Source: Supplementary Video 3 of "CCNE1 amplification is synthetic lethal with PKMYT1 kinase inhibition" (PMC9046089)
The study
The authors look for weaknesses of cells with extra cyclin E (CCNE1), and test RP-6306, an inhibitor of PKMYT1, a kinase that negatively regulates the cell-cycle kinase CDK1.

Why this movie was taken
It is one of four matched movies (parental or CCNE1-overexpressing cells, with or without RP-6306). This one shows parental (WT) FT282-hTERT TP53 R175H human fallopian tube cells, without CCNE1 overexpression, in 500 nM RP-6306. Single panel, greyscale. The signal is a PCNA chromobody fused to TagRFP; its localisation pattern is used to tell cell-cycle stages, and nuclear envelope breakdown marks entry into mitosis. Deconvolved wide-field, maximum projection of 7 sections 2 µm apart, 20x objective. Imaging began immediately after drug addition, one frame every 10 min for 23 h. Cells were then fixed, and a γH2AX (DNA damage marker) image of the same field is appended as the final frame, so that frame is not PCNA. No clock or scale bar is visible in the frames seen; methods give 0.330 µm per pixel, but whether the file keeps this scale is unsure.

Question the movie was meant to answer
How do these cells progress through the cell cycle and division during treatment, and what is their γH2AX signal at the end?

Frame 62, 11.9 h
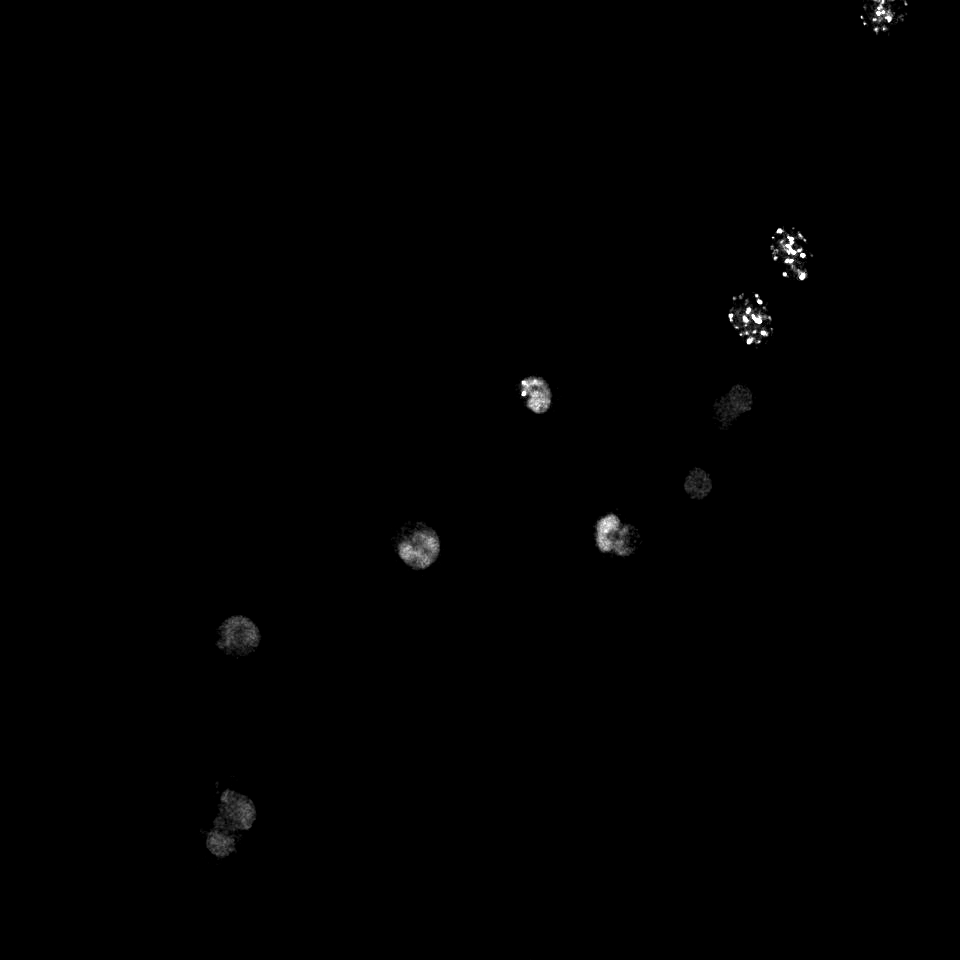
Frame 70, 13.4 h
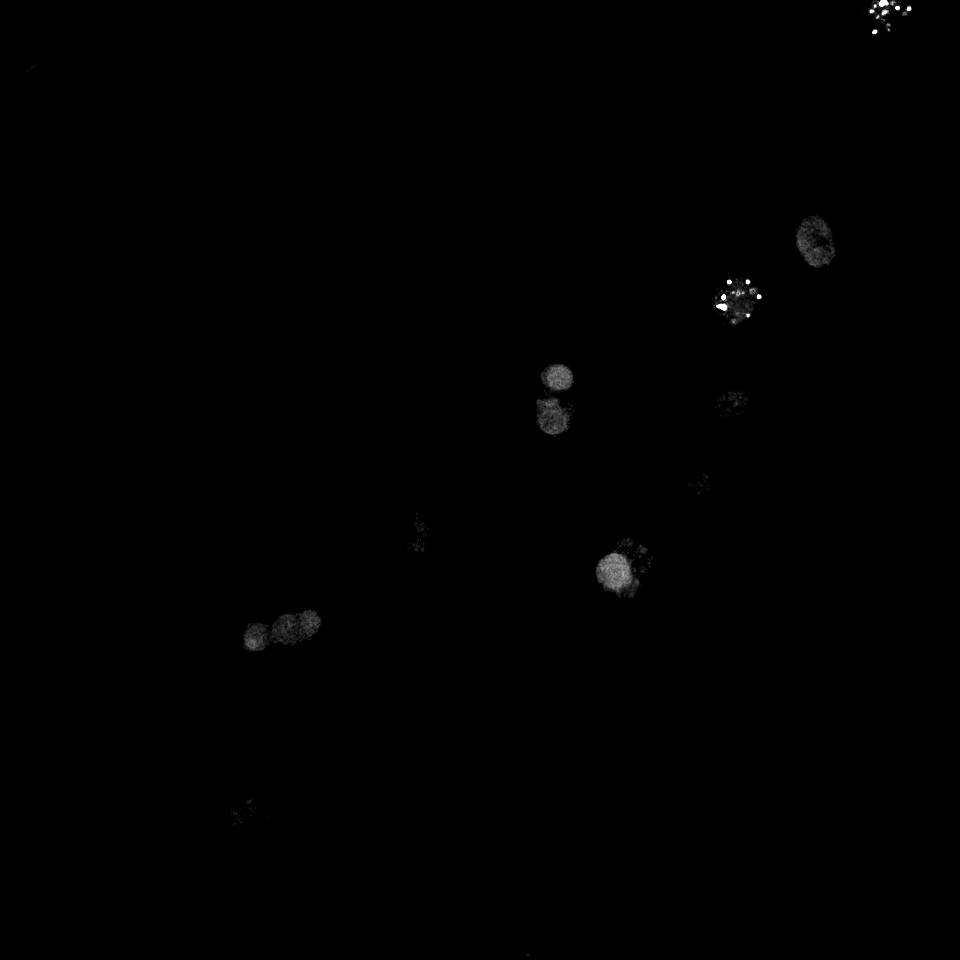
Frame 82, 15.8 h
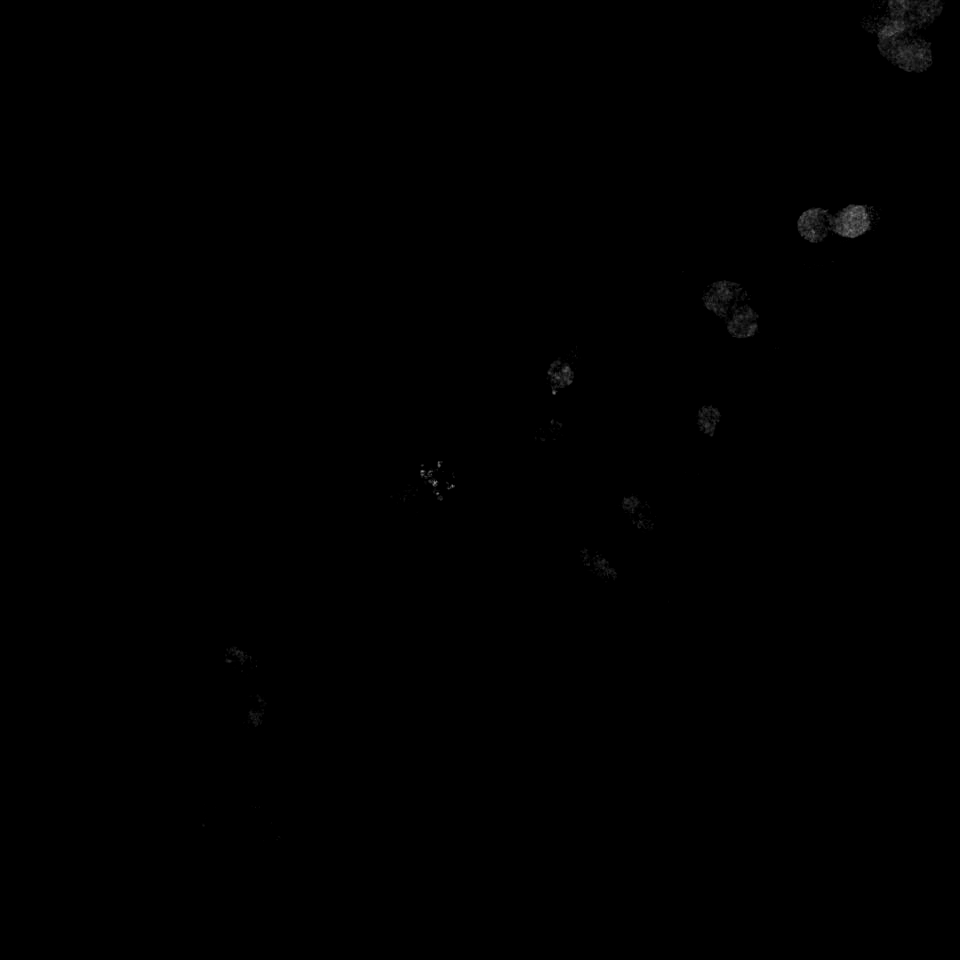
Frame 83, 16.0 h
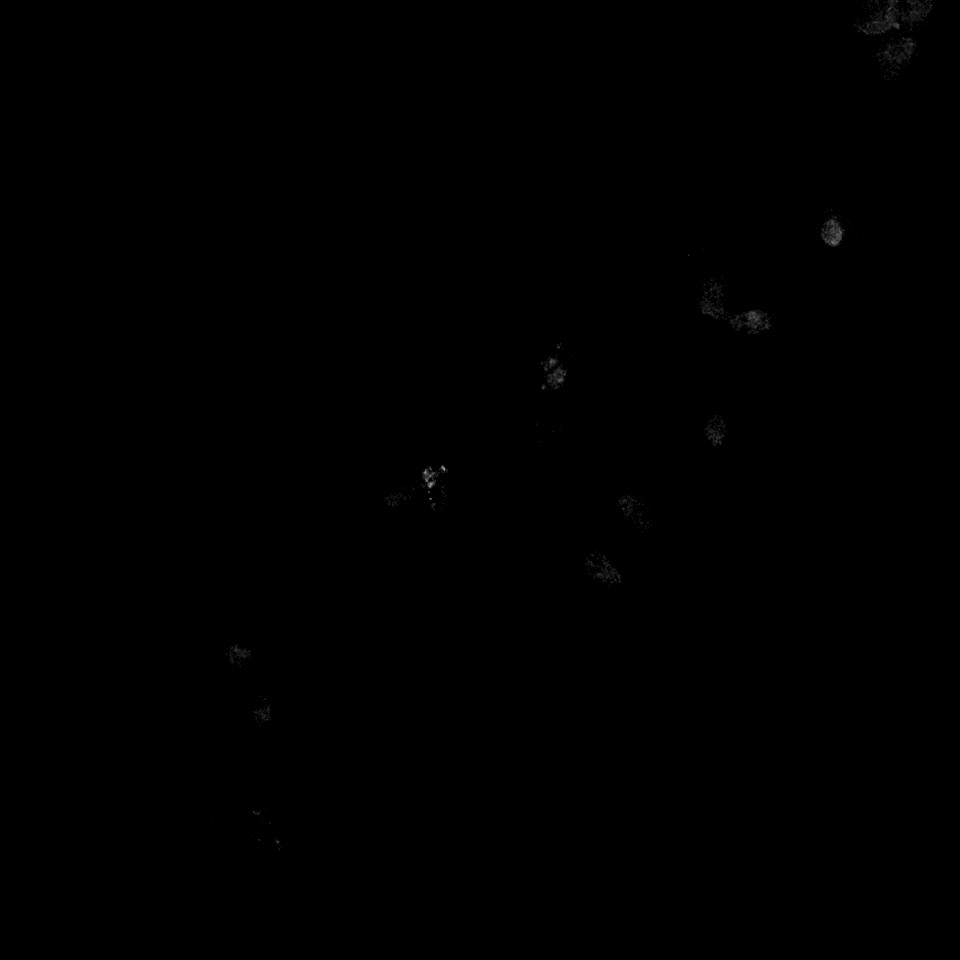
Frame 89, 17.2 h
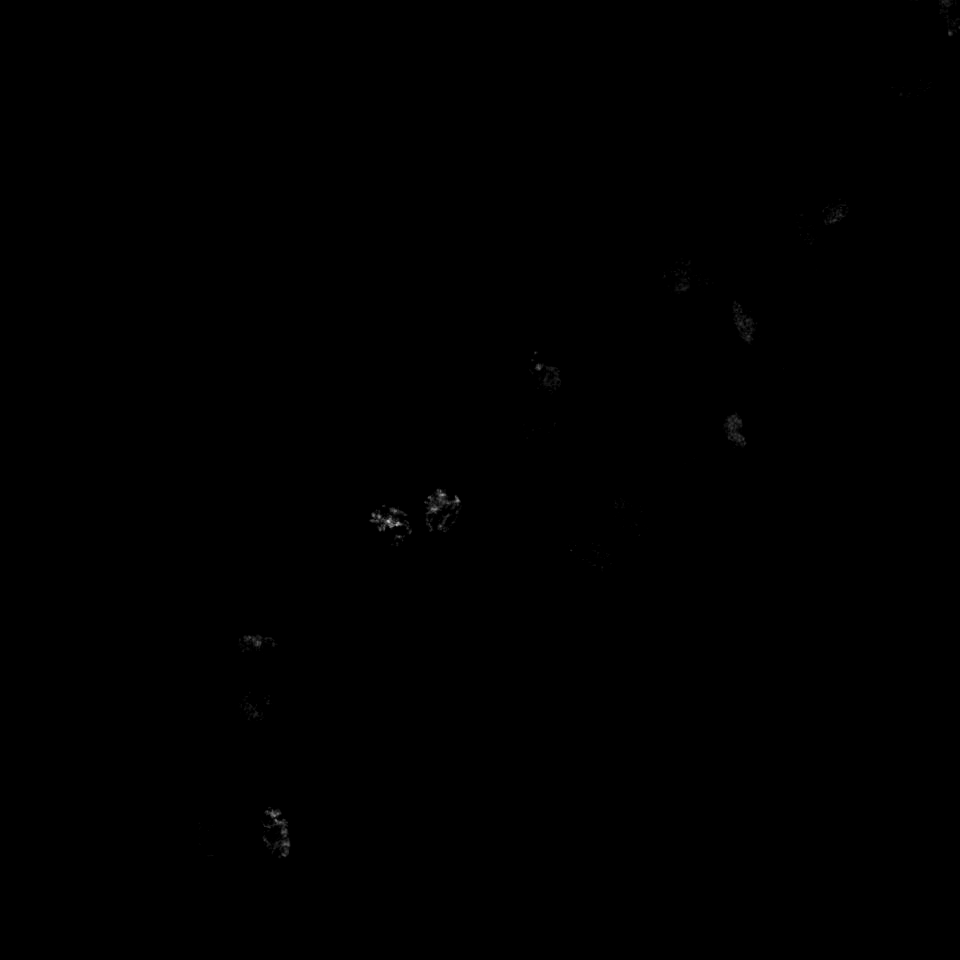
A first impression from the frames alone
G1 length follows lineage or position, and the first cell to divide has some of the slowest daughters. Seen: daughters of the left-of-centre and lowest cells reload PCNA about 3-4 h after division. Daughters of the first divider, to the right, take roughly 6-8 h although they were born earlier. S-phase entry therefore spreads broadly from lower left to upper right rather than following birth order. That first divider also kept large late-S clumps for about 3 h and had a G2 of under an hour. Inference: maternal history (long late replication then a shortened G2) may be passed on as a longer G1, or local density, cell motility or clonal differences may set it. These are few lineages, so this is a hypothesis. If maternal, PKMYT1 loss would act mainly on the next generation's G1.

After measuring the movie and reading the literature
Newborn cells wait different times before copying DNA
In this one field of eight cell families, newborn cells at the lower left tended to start copying their DNA sooner than those towards the upper right, but one pair of mothers with near-identical timing had daughters with very different waits, so the mother's timing is a poor guide, and the untreated movie is just as variable.

First, what could not be tested: the cause. No G1 regulator was imaged, and there is one treated parental field. Position and lineage therefore cannot be separated or replicated.

Newborn parental cells in this field do differ greatly in how long they wait before reloading PCNA. I followed 17 daughters of nine mothers. After division the signal falls to a dim haze or below the display floor, then returns abruptly as bright patches, so the start of S phase is easy to time in most cells. At the stated 10 minutes per frame, G1 ran from 160 to 470 minutes, median 310. The first reader's clock was stretched about 1.17-fold.

The described pattern is partly there. All 6 daughters of the three left-hand mothers took 310 minutes or less; 7 of 10 daughters of the other five mothers took longer, and 3 did not. S-phase start follows the lower-left to upper-right axis (rho 0.90) better than birth order (0.70), but birth time partly follows that axis, which was chosen after looking. The first divider's daughters were slow (370 and 470 minutes), but four daughters of later mothers also exceeded 400.

The proposed cause fails the one matched comparison available. The first divider, M1, and the lowest cell, M2, were practically simultaneous: large late-replication clumps from about frames 29-31 to 52, rounding at 58 and 57, division at about 60. Their daughters waited 370/470 and 250/310 minutes. One pair cannot exclude a small maternal effect. Across eight mothers neither late-S nor G2 length is a useful predictor (an M7/M8 labelling error was corrected by hand only).

Sisters are somewhat alike (intraclass correlation 0.56, permutation p 0.056), yet 4 of 8 pairs differ by 100 minutes or more. Visible-neighbour count (rho 0.43, p 0.09) and motility are not significant, though unlabelled cells cannot be seen.

Seven untreated parental daughters ranged from 340 to 630 minutes with similar sister gaps, so nothing here suggests that the drug lengthens G1; the sample is too small to claim shortening. As a check that the method sees real differences, six untreated CCNE1-high daughters loaded PCNA about 80-130 minutes after division, agreeing with the paper's short G1.

The paper plots single-cell G1 bars of varied length with and without drug, but the passages read do not discuss lineage or position. RPE1 work already reports correlated sister G1 lengths and almost no mother G2 to daughter G1 correlation (PMC5364389). Ordinary G1 variability is the best account; a local influence remains possible. Low interest.

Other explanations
1. Mother's long late S plus short G2 inherited as long G1 (about 5%). Against: one matched pair of mothers (1 of 1 such comparison; two daughters each): M1 and M2 agree in clump period, clump end, gap to rounding and division time, yet daughters take 370/470 against 250/310 min. One pair weakens the idea but cannot exclude a small effect. Across eight mothers, G1 against late-S length rho 0.42 (p 0.31) and against G2+M rho -0.01 (p 0.99). In that script the M7 and M8 clump ends were swapped, and their mother tracks merge; corrected by hand from a check, not re-run, both rhos are about 0.3, still weak, and for G2 in the wrong direction. For: M1; M6, with a long clump period and slow daughters; and the sign of the late-S correlation.
2. Position or local environment (about 15%). For: the diagonal trend. Against: sisters can differ by up to 160 min, although they move apart; neighbour count within 150 px rho 0.43, p 0.09 over non-independent daughters; nuclear speed rho -0.18, p 0.49. Non-expressing neighbours are invisible, so density is not truly measured.
3. Focus, expression or detection limit as main cause (about 5%). Against: M1a and M6a stay visible as diffuse nuclei through G1, then turn patchy; onsets are sharp. For: dim cells such as M1b vanish; PCNA intensity at the end against G1 rho -0.43, p 0.08.
4. RP-6306 lengthens daughter G1 (about 5%). Against: treated median 310 min (17 daughters), untreated 440 min (7 daughters) (p 0.005 ignores sister dependence; four control mothers, some with blebbing divisions, so I do not claim shortening). The paper's DMSO parental mean is about 390 min.

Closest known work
Nearest opened: PMC5364389, hTert-RPE1 with PCNA: daughter G1 lengths of sisters correlate (R = 0.53) while mother G2 and daughter G1 lengths correlate poorly (R = 0.07); S-phase damage in the mother acts through p53/p21. Same: sister similarity with no G2-G1 length link. It also argues that noise in mitotic timing can mask such a link, which applies here too. Differs: p53-competent cells, no PKMYT1 inhibitor. Left as new: only the diagonal order in one field, unreplicated.
PMC12271079 (opened): model, reviewing that sister pairs correlate highly and mother-daughter pairs poorly in cycle length.
PMC13354794 (opened by keyword): PKMYT1 inhibition gives premature anaphase and segregation errors; the passages found report no daughter G1 length.
PMC7018508 (abstract only): long-range correlations of cycle duration in lineage trees.
PMC6423720 (abstract only): phase durations are independent of one another within a cell.
PMC11947467 (abstract only): cell-cycle regulation by crowding in epithelia.

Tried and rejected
Mother late-S and G2 lengths as predictors (M7/M8 clump ends swapped there, hand-corrected and not re-run). Density, speed and final PCNA brightness. γH2AX after aligning a roughly 55-pixel shift: rho -0.58 with G1 (p 0.015, sisters not independent), i.e. slow daughters show less, which does not suggest inherited damage but is confounded by longer time in S of fast daughters and by overlapping nuclei. Automatic backward linking jumped between neighbours and was replaced by waypoint tracks checked in strips. Video 1 daughter C2b was dropped because its signal mixes with a neighbour; C1b and C3b onsets there are approximate.

